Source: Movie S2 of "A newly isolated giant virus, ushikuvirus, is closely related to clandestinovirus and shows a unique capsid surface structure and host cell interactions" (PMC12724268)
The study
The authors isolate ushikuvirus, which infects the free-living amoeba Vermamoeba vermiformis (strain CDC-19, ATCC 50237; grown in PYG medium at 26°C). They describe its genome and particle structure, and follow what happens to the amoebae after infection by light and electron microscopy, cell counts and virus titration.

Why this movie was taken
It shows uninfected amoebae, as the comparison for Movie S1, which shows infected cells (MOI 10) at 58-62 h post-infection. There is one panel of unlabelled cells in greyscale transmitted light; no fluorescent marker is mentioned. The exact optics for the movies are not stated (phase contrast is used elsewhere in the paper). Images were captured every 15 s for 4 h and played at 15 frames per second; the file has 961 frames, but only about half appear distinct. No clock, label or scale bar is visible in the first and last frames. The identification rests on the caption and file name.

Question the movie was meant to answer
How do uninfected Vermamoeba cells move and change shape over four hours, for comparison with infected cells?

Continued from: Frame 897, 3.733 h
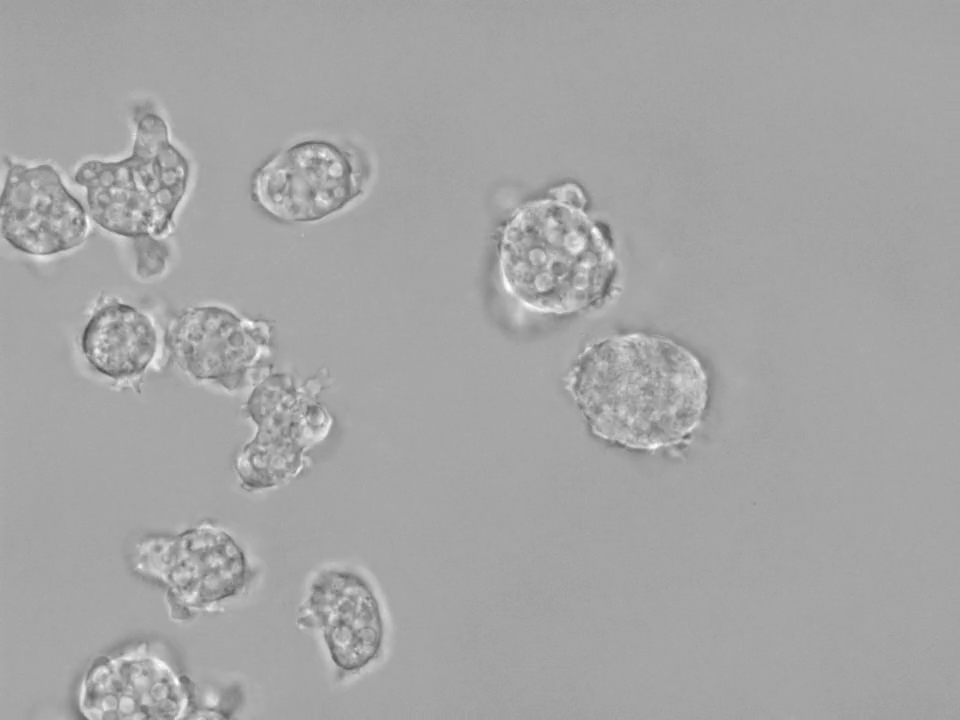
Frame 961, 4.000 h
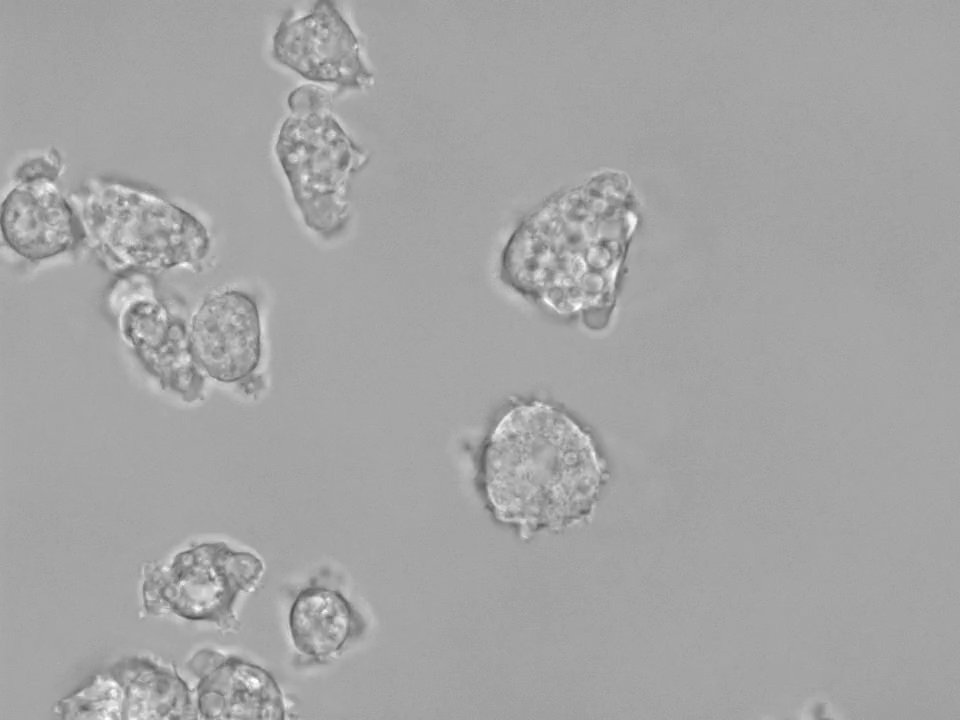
The amoebae end the four hours as they began, making and withdrawing projections, with no clear division, fusion or encystment in view. The giant and its companion touch within three minutes, separate, then reconnect through clear lobes. A round bulb appears at the giant's edge, but within a few minutes it is gone and the outlines are intact. With no free small cell left between them, a retracted bleb or pseudopod is likelier than a bud.

The giant then shifts about one body length in roughly a minute while its companion barely moves, so it can travel, probably when contact breaks and its grip favours one side. Its vacuoles reappear midway, supporting my view that they had only left focus; a faint, smooth central patch, possibly the nucleus, is now visible.

The solitary upper cell rounds, then elongates, its clear lobe nearly touching a newcomer. Other cells crowd the lower edge. The waisted cell that had joined the left-hand group lets go of it, straightens and crawls out of the field within about three minutes. Its waist fills out on the way, so it was a passing constriction and not a division, and its former neighbours stay put.

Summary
Uninfected *Vermamoeba* probably move through competition between actin-rich pseudopods. When one front dominates and grips, the cell crawls; when several compete, myosin contraction retracts them and the cell changes shape in place. These mechanisms are inferred, since nothing is labelled.

From 0 h the cells carried clear projections that were made and withdrawn within minutes, often within thirty seconds. By 0.675 h one cell had crawled about four body lengths in roughly five minutes, and by 1.233 h another had become a slug and left the field. A small cell rounded smoothly by 0.733 h and soon sent out projections again, so this was not encystment; it later touched the giant cell and crawled away. At 1.733 h a cell swelled a clear bleb and recovered within about a minute.

Cells formed a loose group by 1.733 h, which compacted by 2.233 h, loosened by 2.733 h and dispersed by 3.233 h, consistent with weak, reversible adhesion. One giant cell kept remodelling, forming waists that relaxed each time. A second very large cell crawled in from outside the field by 2.733 h, so it was not a daughter, and later touched the first. I saw no clear division, fusion or encystment.

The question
Uninfected cells stay motile and keep changing shape for four hours, alternating between crawling, often in short bursts, and remodelling in place. Rounding is reversible, and most cells are irregular rather than slug-shaped. Start and end (0 and 4.000 h) both show active projections; 0.683 h shows the giant cell's lobes gathered in; 1.733 and 2.733 h show grouping and loosening.

The movie answers the question partly. It describes the behaviour clearly, but speeds can be given only in body lengths, up to about one per minute in the fastest bursts seen, because there is no scale bar; cells also leave the field or focus. It shows one field. In Movie S1 the infected cells have rounder outlines and several become smooth, but others still raise projections. Rounding, clustering or large size alone would therefore not indicate infection; persistent rounding would be more telling.

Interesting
1. The giant cell may have failed an earlier division and become polyploid or multinucleate. It covers about twice the area of ordinary cells, repeatedly forms waists that relax, and shows one possible nucleus at 4.000 h, whereas *Vermamoeba* normally has a single nucleus (PMC9116030). One visible nucleus would favour polyploidy over many nuclei. It is not alone, since at least one other very large cell crawls in. Confidence is low, because contraction also explains the waists. DNA and tubulin staining, with tracking for a day or more, would test this.

2. Uninfected cells group for more than an hour and then disperse, suggesting weak cell-cell adhesion. I am fairly sure of the grouping, less so of its cause; chance meetings or a local attractant could contribute. Comparing tracks with simulated random encounters, at several cell densities, would separate these.

3. Few cells adopt the classic slug form, and many extensions leave focus, perhaps because grip is weak in rich medium on this surface. Frequent turning is an alternative, since *Vermamoeba* can form two or more pseudopods when it changes direction (PMC9116030). Confidence is moderate for the shapes and low for the cause. Interference reflection microscopy would map contact, while changing the coating or replacing PYG with dilute saline would test surface and medium.

